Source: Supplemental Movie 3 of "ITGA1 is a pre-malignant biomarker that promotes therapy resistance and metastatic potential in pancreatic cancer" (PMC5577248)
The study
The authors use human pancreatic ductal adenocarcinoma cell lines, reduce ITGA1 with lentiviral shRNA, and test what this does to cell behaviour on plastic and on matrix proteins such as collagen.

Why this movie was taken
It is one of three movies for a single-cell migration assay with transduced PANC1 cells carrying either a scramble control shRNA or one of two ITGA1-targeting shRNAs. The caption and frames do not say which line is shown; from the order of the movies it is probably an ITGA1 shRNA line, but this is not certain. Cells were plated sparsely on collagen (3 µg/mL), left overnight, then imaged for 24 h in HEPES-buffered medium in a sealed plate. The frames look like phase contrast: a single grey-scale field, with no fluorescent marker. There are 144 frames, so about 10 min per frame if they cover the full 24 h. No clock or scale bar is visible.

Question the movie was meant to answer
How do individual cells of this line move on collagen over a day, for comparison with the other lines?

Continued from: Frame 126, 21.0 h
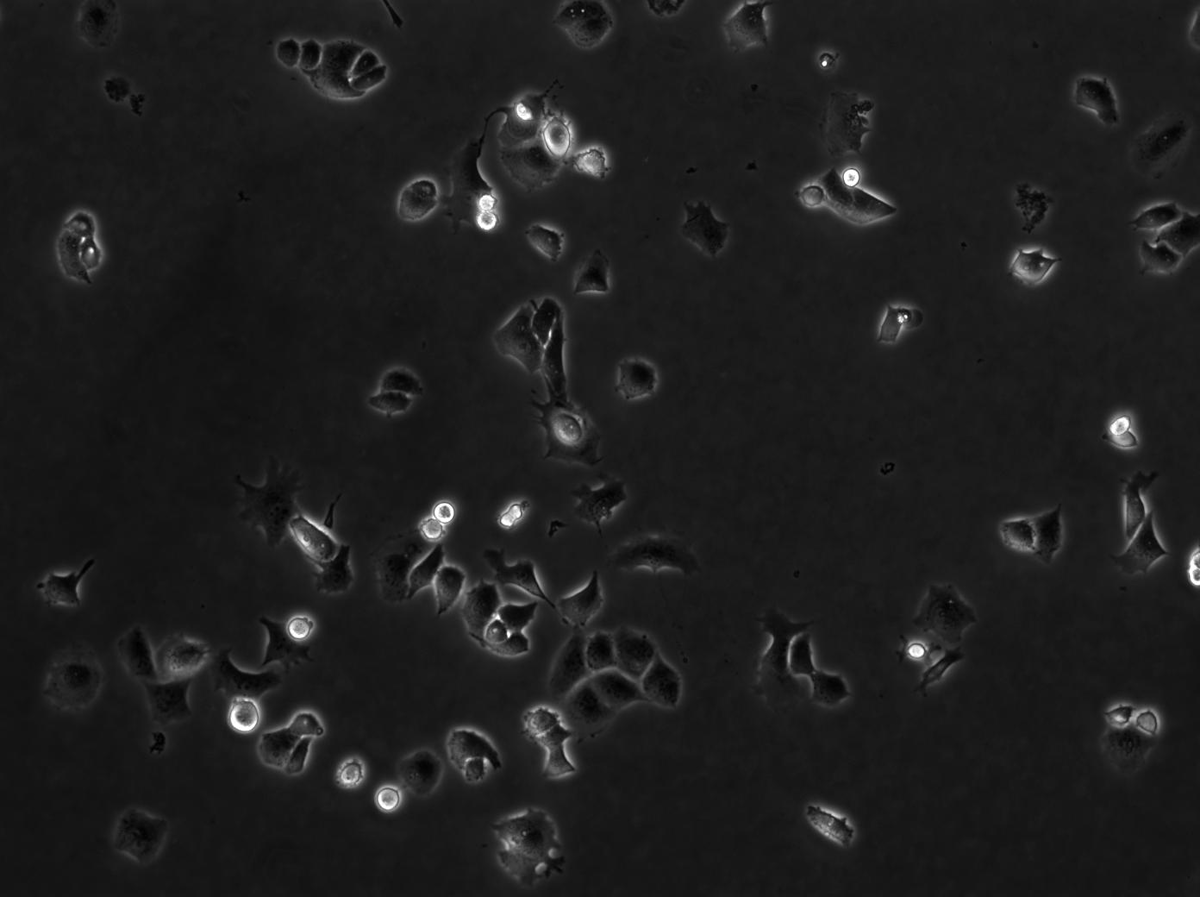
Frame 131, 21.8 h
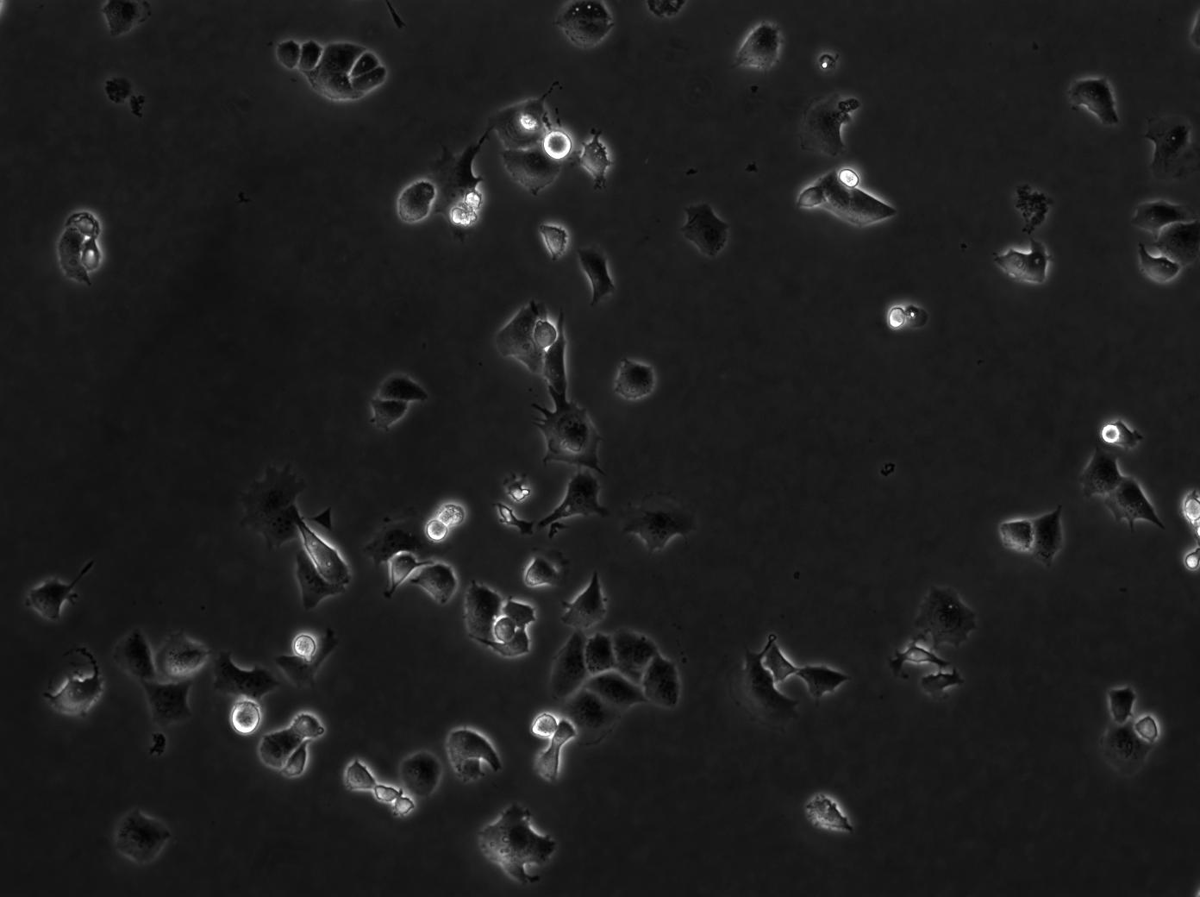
Rounding here again proves to be a reversible loss of spreading as well as a route to division. The central large cell's dome brightens into a near-ball within its spiky margin, then flattens between 21.7 and 21.8 h with no visible cleavage, so my mitosis reading there was probably wrong. Its retained margin adhesions may have allowed such rapid respreading. By contrast, the pinched ball below stretches into a chain of bright bodies, then separates by 21.8 h into a blebby piece and a pointed, flattening one, further supporting cytokinesis. Near the bottom, a ball splits by 21.7 h into small joined bodies, probably after only about an hour's rounding.

The star-shaped crawler elongates up to the large cell by 21.5 h, then broadens. Another crawler briefly touches the dividing bodies, stretches sideways by 21.7 h, and recoils into a compact cell within about 10 min, probably as myosin tension breaks its end adhesions. The broad crescent to their right slowly draws in its ends and becomes a star, losing its polarity.

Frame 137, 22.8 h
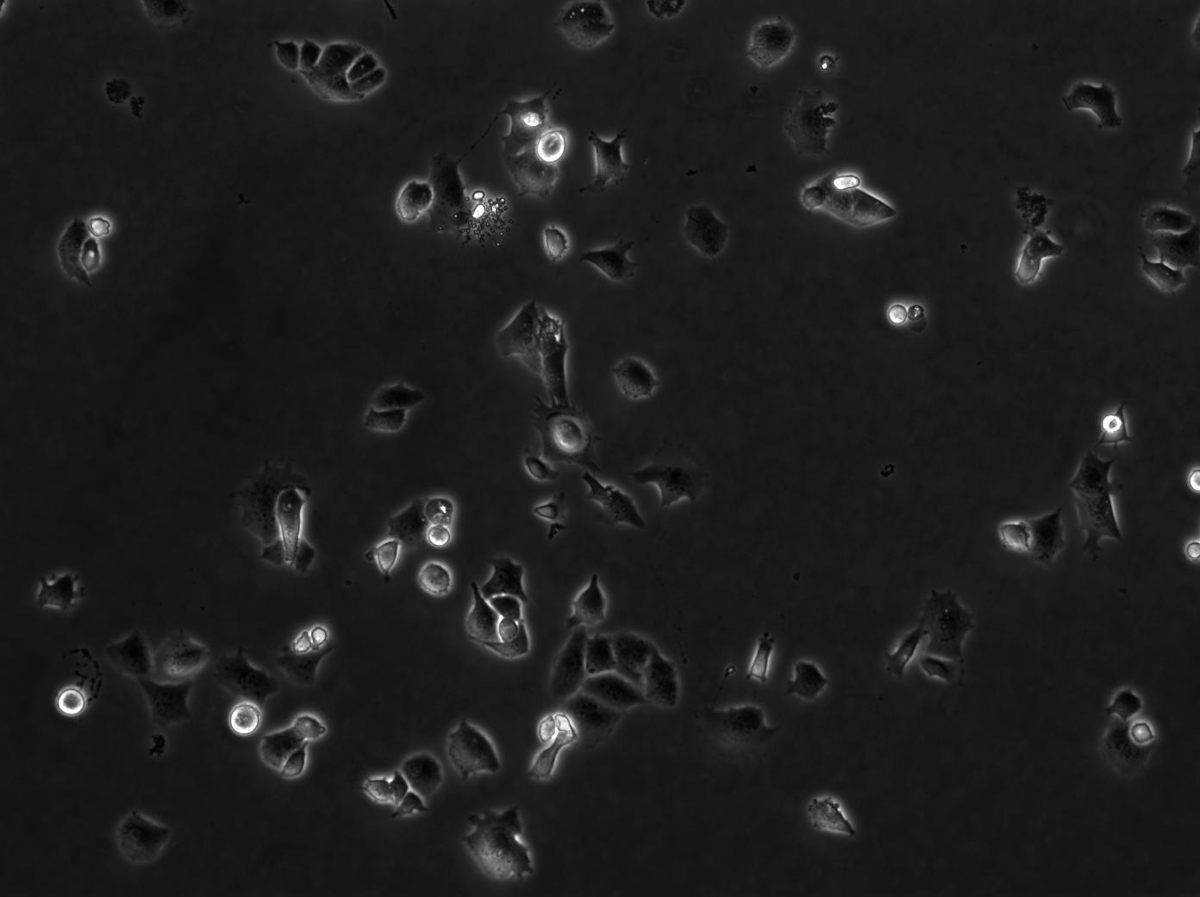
Death now follows one very long rounding, while other cells round, divide and crawl normally. Beneath the flat cell near the upper cluster, the two paired balls, which came from the cell round since about 4.7 h, turn into a lumpy mass that bubbles at 22.0 to 22.2 h and scatters fine debris around a few bright remnants by 22.8 h. In drug-arrested cells a protracted mitosis can end in death or in exit without division [PMC4868679]; something similar may have happened here, though no marker shows the chromosomes. A ball at the left, round since about 15.6 h, instead breaks into a chain of bodies by 22.0 h, probably a late cytokinesis.

The left crescent cell rounds by 22.3 h, leaving a beaded arc along its old margin. Its body probably contracted while some adhesive contacts held, perhaps on entering mitosis. The blebby and pointed central sisters both become small spread cells by 22.2 h, confirming live division products, and the chain near the bottom also flattens. The large central cell domes again, so its respreading was brief.

The star-shaped crawler leaves that cell, stretches to the flat cell beside it, then parts as a spindle. The compact crawler instead elongates sideways and joins the cluster below by 22.5 h. At lower right, the broad cell separates from two smaller neighbours, so contact outcomes remain mixed.

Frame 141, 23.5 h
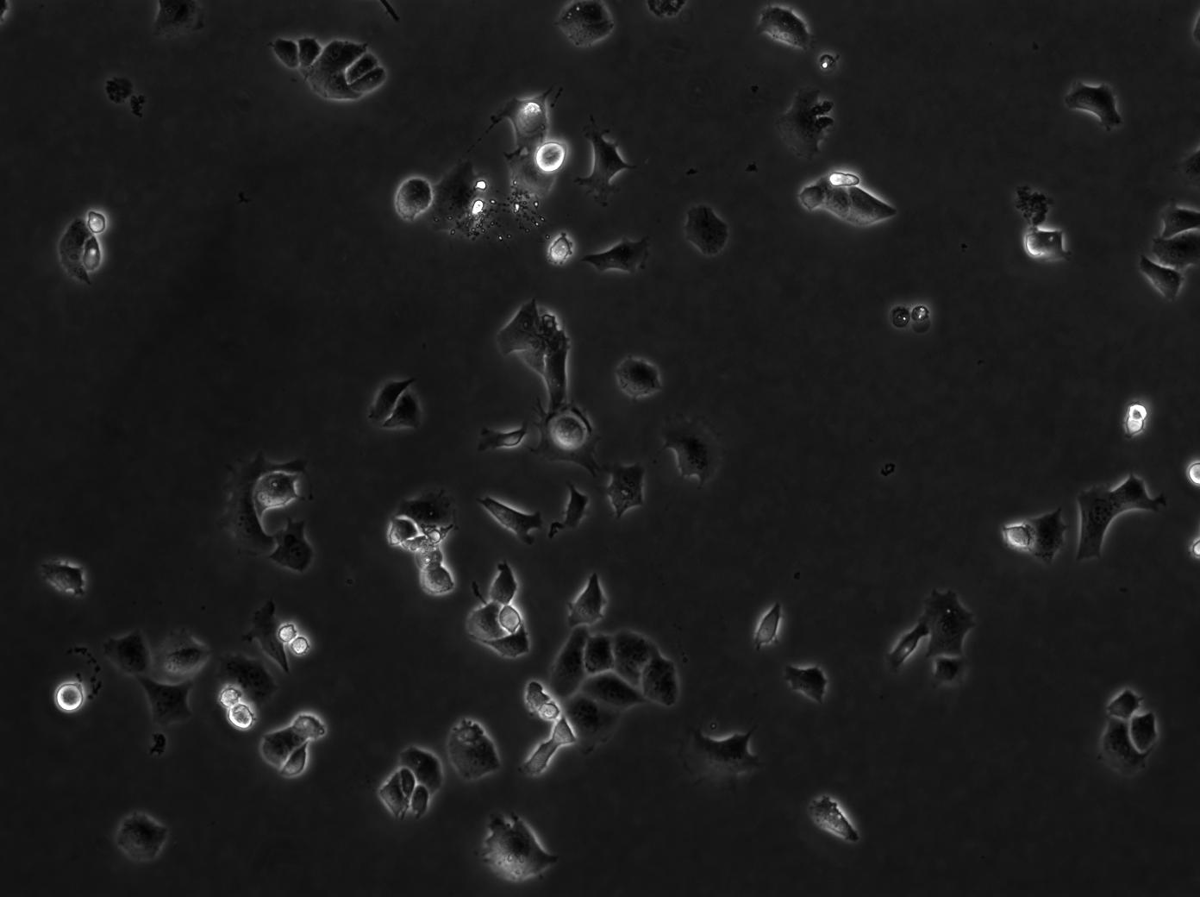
Cells keep crossing between rounded and spread states as the day ends. The ball at lower left, round since about 16.3 h, elongates by 23.3 h and cleaves by 23.5 h into two joined bodies, so division followed some seven hours of rounding. The bright cell against the epithelial-like cluster turns lobed at 23.0 h and resolves into two elongating bodies, so this blebbing too probably accompanied cytokinesis. At lower right, the round cell flattens into its neighbours.

Contact remains temporary: the compact crawler that had joined the central cluster stretches out by 23.0 h, is free by 23.2 h and becomes a spindle, while another cluster cell points into the vacated space. At the right, a spread cell extends up to the ball-shaped cell by 23.2 h, then bends into a broad arc as that cell loses its spread base.

Further deaths are likely. In the isolated pair, the remaining bright ball abruptly dims by 23.0 h yet stays small and granular beside the partner that had paled the same way near 15.6 h, suggesting that its membrane failed rather than that it spread. Above the left central cluster, the pair of round bodies left by the earlier collapse breaks down into pale, granular remnants between 23.0 and 23.3 h, which favours death over mitosis there.

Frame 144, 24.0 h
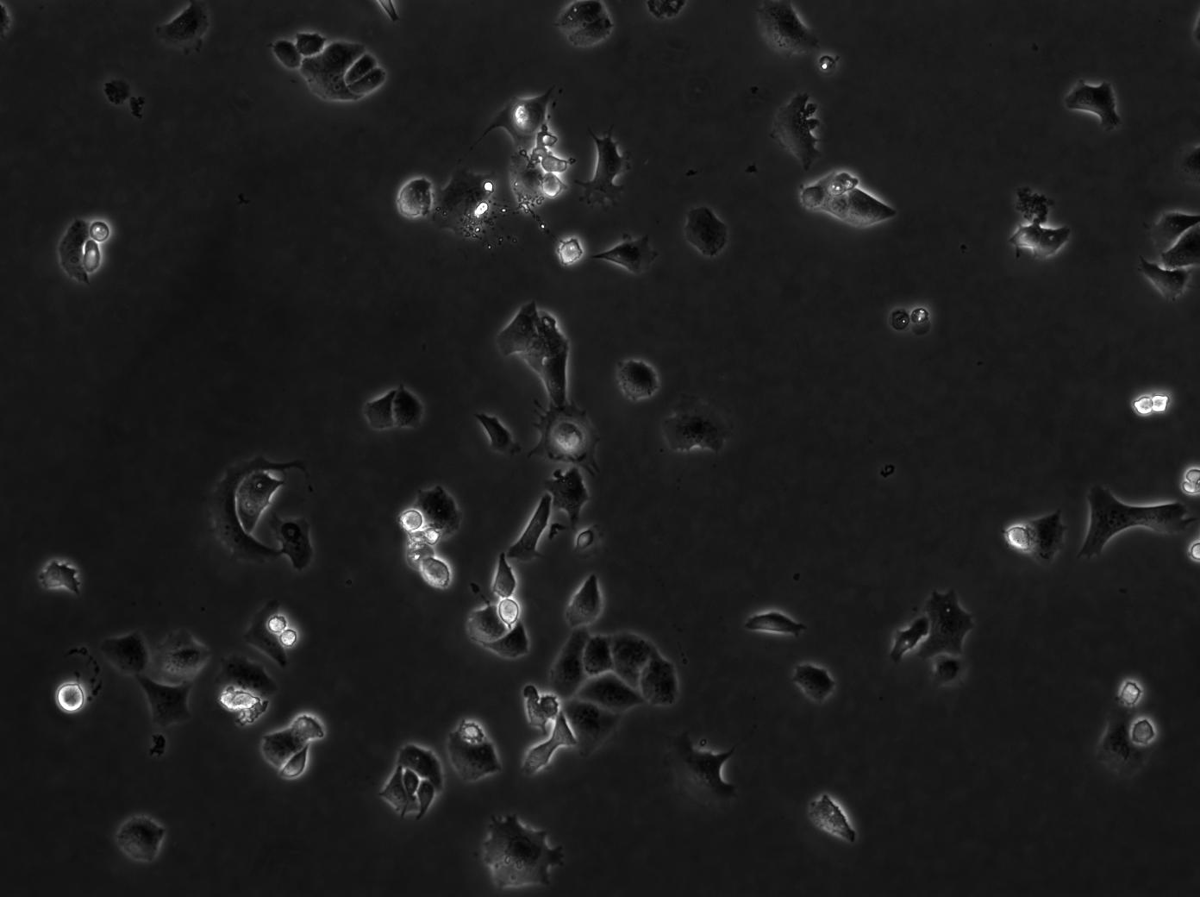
The crawlers still repolarise within tens of minutes at the end of the day, so their adhesion turnover remains active. An isolated spindle right of the lower cluster shortens to a compact triangle by 23.7 h and re-extends at roughly right angles by 23.8 h. The central spindle also broadens, turns and by 24.0 h stretches between two neighbours. Near it, a star-shaped cell contracts at 23.7 h, shifts beneath the domed cell and respreads, while a small cell that had crawled up to the old scrap moves off it and rounds. The scrap itself has not moved since 18.6 h.

Two of the three flat cells at lower right round by 23.8 h, perhaps for mitosis. Near the top, a ball abruptly becomes a chain of bright bodies by 23.8 h; cytokinesis with blebbing is likely, death possible. The dimmed isolated pair stays unchanged, supporting death.

Over the day, these cells could attach, polarise, crawl and divide on collagen, but individual travel was uneven and often interrupted by rounding or contact. Whether ITGA1 loss changed this requires the other lines.

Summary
PANC1 cells crawl by gripping collagen through integrins, extending an actin-driven front and pulling the rear free, probably with myosin. Most were attached and spread at 0 h. One spindle cell repolarised within the first hour, released its tail by 1.5 h, recoiled again by 4.9 h and stretched a third time from 7.2 h, before rounding at 10.4 h. Other crawlers repeated this stretch-and-release pattern, notably at 13.1–13.4 h, 16.3–16.8 h and 23–24 h, so adhesion turnover continued all day.

Rounding often interrupted travel. Some balls divided and their daughters respread, as at 3.0–4.5 h and 12.9–14.4 h; others flattened without visible cleavage. Cells also met and parted repeatedly, while a cluster near the lower centre stayed together as a compact sheet from about 15 h. Several blebbing masses resolved into living cells, but round cells probably died near 10.5–11 h and 15.6 h and at three places at 22–23.3 h, by abrupt paling or break-up. At 24.0 h spread, rounded and crawling cells still coexisted.

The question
The movie answers partly. These cells can move singly on collagen, but mostly in bursts: they elongate, recoil and turn rather than glide steadily. Motility is very uneven. Tracked objects of single-cell size shift by a median of only about a tenth of a rounded cell's diameter per hour, while the fastest tenth move more than half a diameter. The first spindle cell ran repeatedly; the other stayed put until it shortened from 8.7 h. Contact and rounding often end a run. Measured the same way, Supplemental Movie 2 gives nearly the same median hourly shift, whereas Movie 1 gives about three times more, with more elongated, long-tailed cells. If Movie 1 is the scramble line, as the order suggests, this fits weaker motility after ITGA1 loss. But the lines are unidentified, each is one field, and density differs, so the movies as supplied cannot prove it.

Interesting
First, several cells rounded and respread without dividing. A small central cell did so repeatedly (5.5–7.4 h), the static spindle flattened after more than six hours round (16.1 h), and a ball at the top split into two bodies at 14.8 h that fused again and flattened as one. I am fairly sure of these behaviours, not their causes. In HeLa cells, partial loss of adhesion alone can trigger contractile rounding [PMC10165398]. Labelled histone, paxillin and myosin, with myosin inhibition, would separate adhesion loss from failed mitosis.

Second, rounding lasted very different times: about an hour before one cleavage (12–13 h), over three hours for two cells (cleaving at 13.6–13.8 h), six to seven hours for others (22.0 and 23.5 h), and some 13 hours for a cell that broke up near 18 h and died by 22.8 h. Delayed mitosis is plausible, but imaging stress is an alternative, and blebs can mimic extra daughters. Labelled chromosomes and spindles would test it, in all three lines and on other matrices.

Third, cell material outlasted the cell's hold on it: a tail tip near 17.5 h, a scrap at 18.6 h that never moved, and a beaded arc at 22.3 h. The crescent cell even seemed to strand one horn near 11 h and pull it back in by about 14 h. Adhesions may outlast the membrane joining them to the body. I am moderately confident; a membrane dye, integrin β1 staining and traction measurements, compared across the three lines, could test whether ITGA1 matters.

